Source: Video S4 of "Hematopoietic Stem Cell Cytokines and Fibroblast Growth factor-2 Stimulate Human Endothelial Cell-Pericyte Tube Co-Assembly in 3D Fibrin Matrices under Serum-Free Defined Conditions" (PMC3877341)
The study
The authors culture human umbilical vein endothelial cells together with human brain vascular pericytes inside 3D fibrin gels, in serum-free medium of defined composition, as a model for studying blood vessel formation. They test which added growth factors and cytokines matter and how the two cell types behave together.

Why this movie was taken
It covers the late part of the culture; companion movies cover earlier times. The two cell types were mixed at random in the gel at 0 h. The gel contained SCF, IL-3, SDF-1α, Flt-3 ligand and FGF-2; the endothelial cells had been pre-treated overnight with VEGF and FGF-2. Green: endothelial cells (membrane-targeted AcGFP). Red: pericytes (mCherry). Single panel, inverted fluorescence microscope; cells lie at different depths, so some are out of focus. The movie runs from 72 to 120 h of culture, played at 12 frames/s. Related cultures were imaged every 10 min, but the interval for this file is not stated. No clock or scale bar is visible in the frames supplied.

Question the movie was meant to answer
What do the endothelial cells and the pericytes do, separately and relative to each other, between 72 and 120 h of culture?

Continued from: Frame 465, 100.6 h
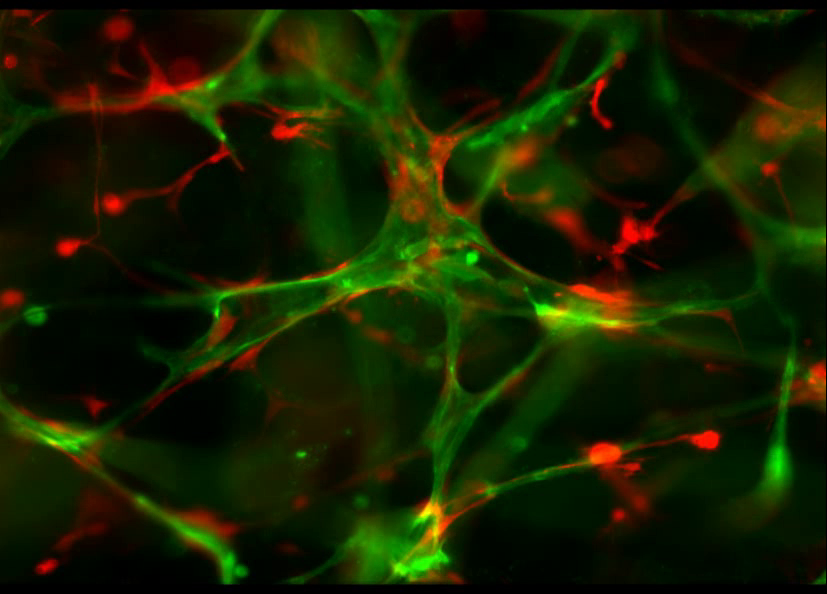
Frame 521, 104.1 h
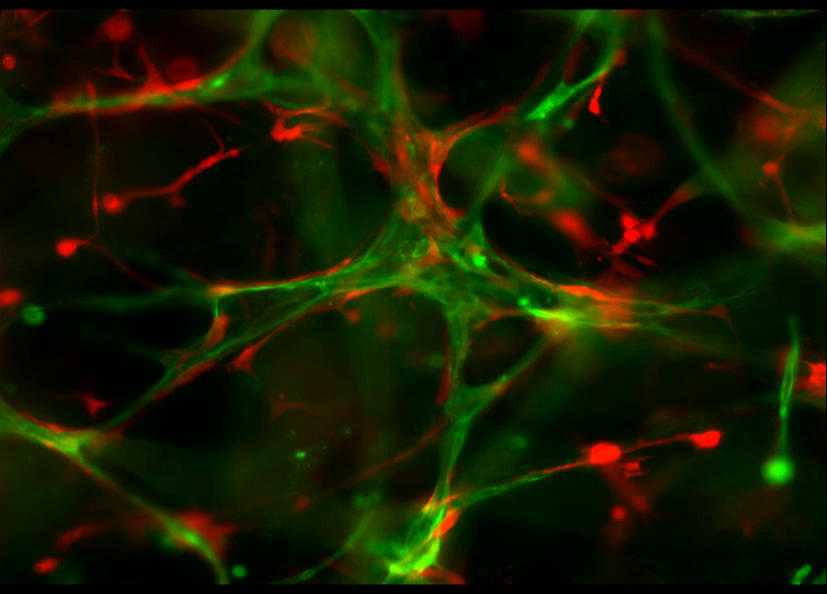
The endothelial cells are trading one connection for another again, and contact with a pericyte still does not secure a link. The upper-right segment that had reached the trunk pericyte pulls back steadily after 101.2 h, while pericyte processes still span part of the gap. The sprout to the probing pericyte is also absorbed into the upper-left trunk, and the pericyte process straightens without following it.

At the web's upper-right corner, endothelium instead builds a wedge by 103.5 h, joining a deeper cord, probably by membrane spreading along existing contacts.

The right-hand bend loses its endothelial link. The nearby teardrop cell's thread shortens, and by 104.1 h its body is spherical on a straight stalk, suggesting detachment and cortical contraction; early death is possible.

The rounded body in the web briefly overlaps pericyte signal around 101.8–102.4 h, then separates beside a small pericyte-marked spot. Contact or shared debris fits, but not proven engulfment.

One off-vessel pericyte now moves. The rounded body that had hung by a neck below the upper-right branch since 72 h starts to be drawn up its own neck from about 101 h. From the left-hand trunk, a faint pericyte strand rises into the gel. Other rounded bodies stay anchored.

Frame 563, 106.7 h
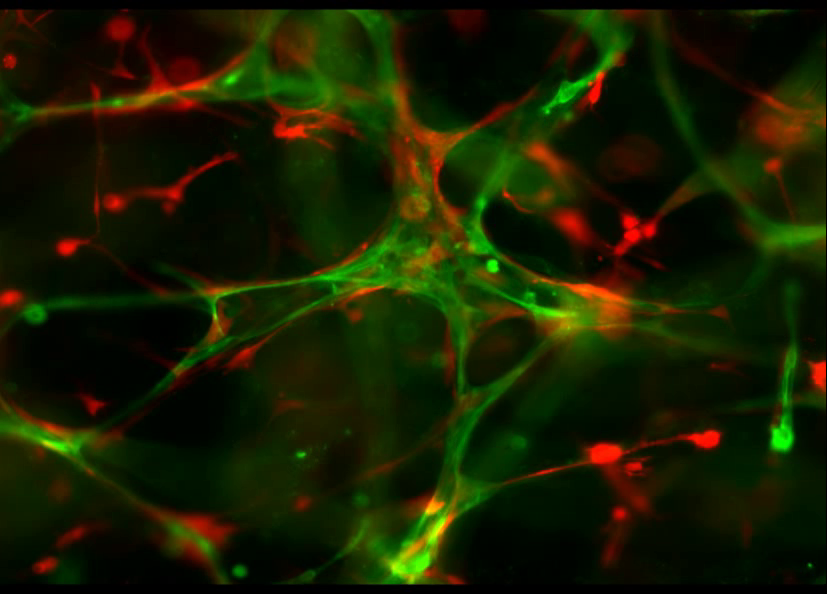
The endothelial cells are consolidating some links while abandoning others, and the cell I suspected of dying at the right edge is recovering motion. Its spherical body is drawn up its own stalk, slowly at first, and by 106.2 h becomes irregular and lobed. Stalk contraction followed by renewed protrusion fits a living cell re-spreading; blebbing before death is still possible.

At the web's upper-right corner, the wedge tightens from about 105.4 h into a smooth, bright concave edge continuous with the deeper cord, probably as tension is carried across new junctions. The far-left cord also becomes clearer between the left-hand node and a rounded endothelial cell, though focus may help.

In the lower right, endothelium again withdraws from the pericyte process it had recolonised, leaving it mostly bare. A surviving pericyte may guide regrowth but does not hold it. The upper-right segment also keeps retracting.

The pericyte hanging below that segment draws its body up to the endothelium and lies along it by about 106 h, a short-range recruitment. At the left-hand node, a pericyte starts out into the gel along the line of the endothelial sprout that has just withdrawn there. The probing pericyte loses its forked tip; other rounded bodies stay anchored.

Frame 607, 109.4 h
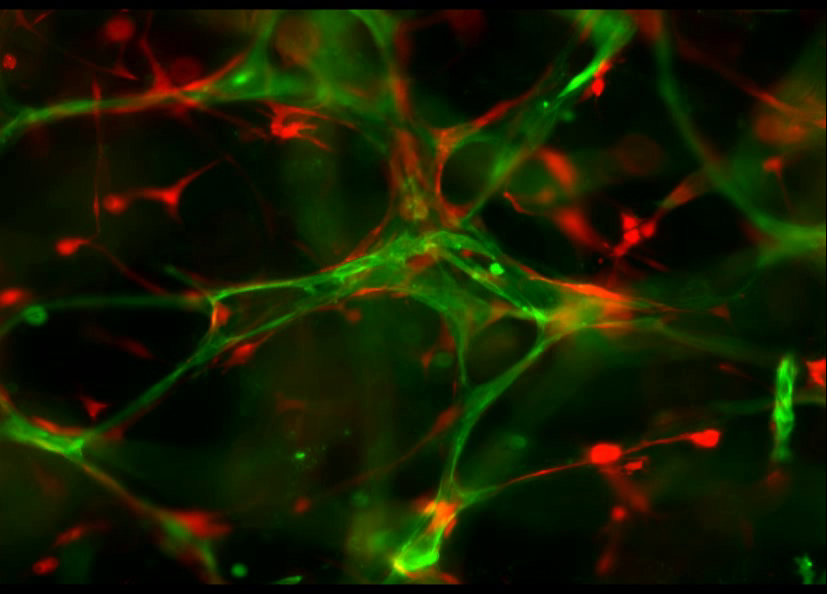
The endothelial cells are dismantling one corner of the central web while tightening its connection into the rightward branch. The smooth concave edge at the upper-right corner lets go between 107.6 and 108.0 h, so the consolidation I described there was brief. By 109.4 h, membrane instead forms a bright arch running from the left-hand arm into the rightward branch, whose paired margins still enclose the rounded body and suggest a lumen. Sudden junctional release followed by redistribution of tension probably explains this. The descending branch's upper end thins as its link to the rightward branch strengthens.

At the right edge, the spherical cell becomes irregular, then spreads up its shortening stalk into a ridged rod by 109.4 h. This strengthens the case for recovery over death, though it touches no other endothelium; pericyte signal lies at its lower end.

The upper-right segment stops retracting and narrows into a straight cord. At the left-hand node, the pericyte that had started outward releases its rear from the wall after 108.3 h and by 109.4 h is a free spindle in the gel, so pericytes can leave as well as join. The probing pericyte thins its long arm and broadens its anchored body; rounded bodies stay put.

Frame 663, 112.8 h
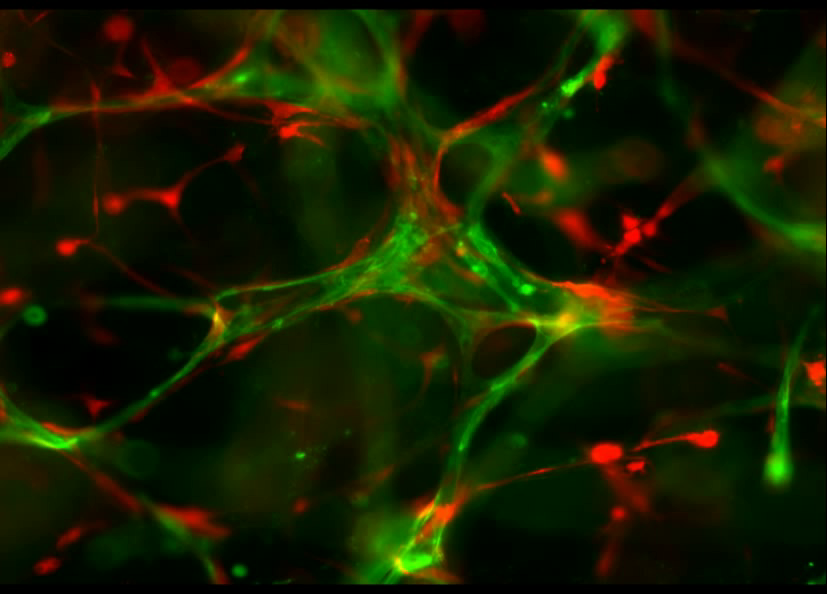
The endothelial cells are undoing the central arch and rebuilding the corner they had just released. From about 110.6 h membrane thins at the arch's apex, and the left-hand arm gathers into a fan against the trunk. By 112.3–112.8 h the upper-right corner is again a smooth edge joining the rightward branch to the deeper cord. Junctions are probably giving way and re-forming as tension shifts. The web's lower margin persists, while the descending branch's old upper root thins to a small web, leaving the rightward branch as its main link.

The rounded body slides toward the rightward branch, trailed by small bodies, one pericyte-marked. Shed material within a lumen fits this better than a single migrating cell, though neither is proven.

At the right edge, the rod-shaped cell shifts its body downward and trails a long tail, supporting survival. The far-left cord withdraws from its rounded endothelial neighbour, just as the pericyte that left the node crosses the gel and its front reaches the cord's line from about 111 h.

The probing pericyte's arm meets a lobe from the pericyte under the upper trunk near 111 h; the two then part, leaving a swollen tip on the arm. Whether material passed across cannot be told.

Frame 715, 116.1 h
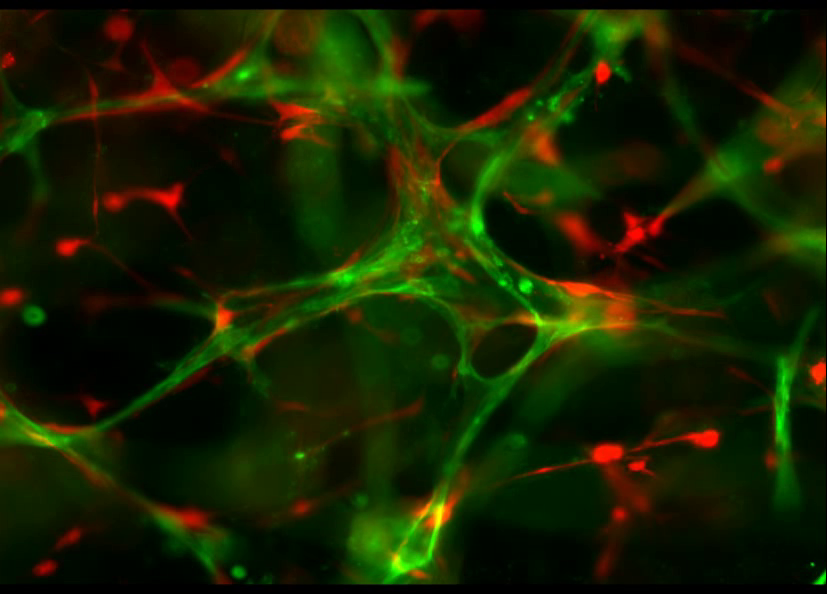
The endothelial cells are again restoring links they had nearly lost, while pericytes rearrange in the gel. At the web's upper-right corner, the deeper cord and rightward branch become one smooth curve by about 114.4 h. A bright endothelial swelling gathers there, probably a cell body moving along the join. Below, the descending branch's old root lengthens and reconnects by 115.0 h, closing a ring, so my view that the rightward branch had become its main link was premature.

At the right edge, the teardrop cell keeps its rounded end until about 113.9 h, then spreads into a long rod, its upper end near a faint strand from the rightward branch. This strongly favours survival; contact is unproven. The rounded body in the web barely moves, giving no support for active migration.

The pericyte that left the node now lies along the path of the far-left cord, stretching back toward the node by 115–116 h as the endothelium there shortens: it reached the path while the link was being lost. The probing pericyte steadily withdraws its long arm while its body stays anchored. The lower-right pericyte's long process also pulls back from the descending branch, showing that even a long-lasting pericyte bridge can release.

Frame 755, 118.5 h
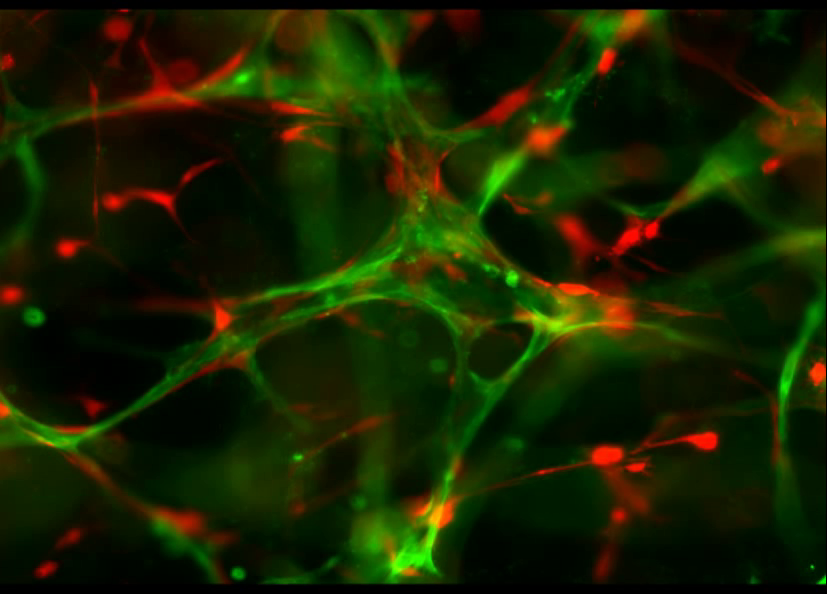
The endothelial cells are taking apart the smooth corner they had rebuilt in the web, while two pericytes regrow reach they had just given up. The bright swelling narrows from 116.5 h, then lengthens up the deeper cord; by 118.5 h it is a spindle beside the out-of-focus pericyte, tied to the web by a thin tail. A cell body moving outward while its rear adhesion thins would explain this. Inside the web, the strand joining the rounded body to the rightward branch is lost around 116.9–117.3 h, and the body edges back. It may therefore have been tethered, not free in a lumen as I favoured.

The ring stays closed as endothelium extends a second root down the descending branch. Below the left-hand node, a sprout lengthens toward the pericyte strand left there. The right-edge cell stretches up to the field edge.

The probing pericyte sends out a new curved process, and the lower-right pericyte again reaches the descending branch's foot, so their withdrawals were temporary. Both bodies remain anchored.

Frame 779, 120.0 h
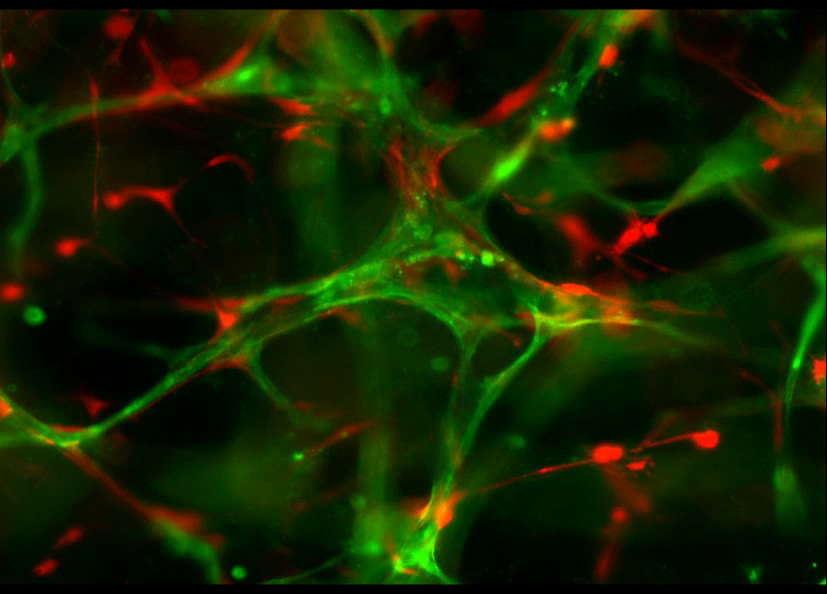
The endothelial cells end the movie still remodelling. At the web's upper-right corner, the spindle's taut tail is lost by about 119.0 h while its body draws up against the pericyte. Web membrane then spreads back toward it, re-forming a faint smooth corner by 119.5–120.0 h. Rear release followed by protrusion along the old path would explain this. The small ring's lower crosslink opens downward, leaving two nearly parallel roots that meet near the descending branch's foot, probably as the junction between them peels apart under tension. The rounded body moves further back from the rightward branch, as expected after losing a tether, but its identity remains unclear.

The right-edge cell moves up toward the neighbouring tube, which it appears to reach, leaving its lower end detached.

The probing pericyte hooks its curved process while its body stays anchored. Over 48 h, endothelial links have turned over repeatedly around enduring trunks. Most rounded pericytes have only reshaped in place, but a few pericytes moved between tubes: from the upper-left to the left-hand trunk, from the rightward branch to a deep tube, and from the node toward the far-left cord; another was drawn onto the upper-right branch.

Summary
Human endothelial cells and pericytes, mixed at random in serum-free fibrin, had already built a branched network by 72 h. Its broad trunks and central junction lasted to 120 h, with bright margins suggesting lumens. Around them, endothelial cells kept exchanging thin links, probably by actomyosin-driven retraction and renewed protrusion. They abandoned the left-hand cord by 77.7 h, opened the left-hand node around 85 h, and fused the right-hand bend by 89.2 h, only to lose it again by 104.1 h. The web's upper-right corner formed at 103.5 h, released near 108 h, re-formed by 112.8 h, came apart by 118.5 h and faintly re-formed by 120 h. Pericytes on walls flattened and extended processes, mainly between 83 and 101 h. Most rounded pericytes between tubes kept their bodies in place, but a few pericytes moved: one crossed from the upper-left to the left-hand trunk (74.7–86 h), one left the rightward branch for a deep tube (88.5–95.6 h), one was drawn onto the upper-right branch (101–106 h), and one left the node for the far-left cord's path (107–116 h). Pericytes often outlasted the endothelium they had touched, so contact alone did not stabilise thin cords.

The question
The movie answers this largely. Endothelial cells keep the main trunks but repeatedly retract, reconnect and reshape peripheral links (compare 72.0, 83.5, 95.6, 106.7 and 120.0 h). Pericytes on trunks elongate along them, rounded off-vessel bodies mostly stay anchored and probe locally, and a minority migrate through the gel to another tube. Such tube-to-tube transfers are known from related cultures (PMC9441561). Recruitment therefore continues after 72 h at a low rate, alongside departures. On thin cords the two types move quite independently: endothelium had left the lower-right pericyte by 80.5 h, returned along its process by 100.6 h and left again by 106.7 h. Widefield depth overlap prevents proof of abluminal position, true contact or open lumens, and without a comparison culture, pericyte effects remain untested.

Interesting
1. Endothelium returned along a pericyte process it had abandoned (lower right, 100.6 h), then withdrew. Pericytes, or matrix and tunnels left in the fibrin, may guide regrowth without securing it. Moderate confidence in the pattern, low in the cause. Test: ablate surviving pericytes with a laser, stain laminin, collagen IV and fibrin tunnels, and score regrowth.

2. The right-edge endothelial cell, left as a deep tube collapsed, became spherical by 104.1 h, then re-spread into a long rod by 116.1 h and approached a tube by 120 h. Rounding may be a reversible response to lost anchorage rather than death. High confidence in re-spreading, low in mechanism. Test: combine a live caspase reporter with ROCK or integrin inhibition.

3. Pericytes split into stayers and movers: rounded bodies held position for most or all of 48 h, while slender ones crossed whole gaps in 7–9 h. One left the node along the line of an endothelial sprout that had just withdrawn, so movers may use ready-made tunnels while stayers are walled in by fibrin. High confidence in the movements, low in the reason. Test: image fibrin with the cells, block membrane metalloproteinases or PDGFRβ, and track bodies in confocal 3D.

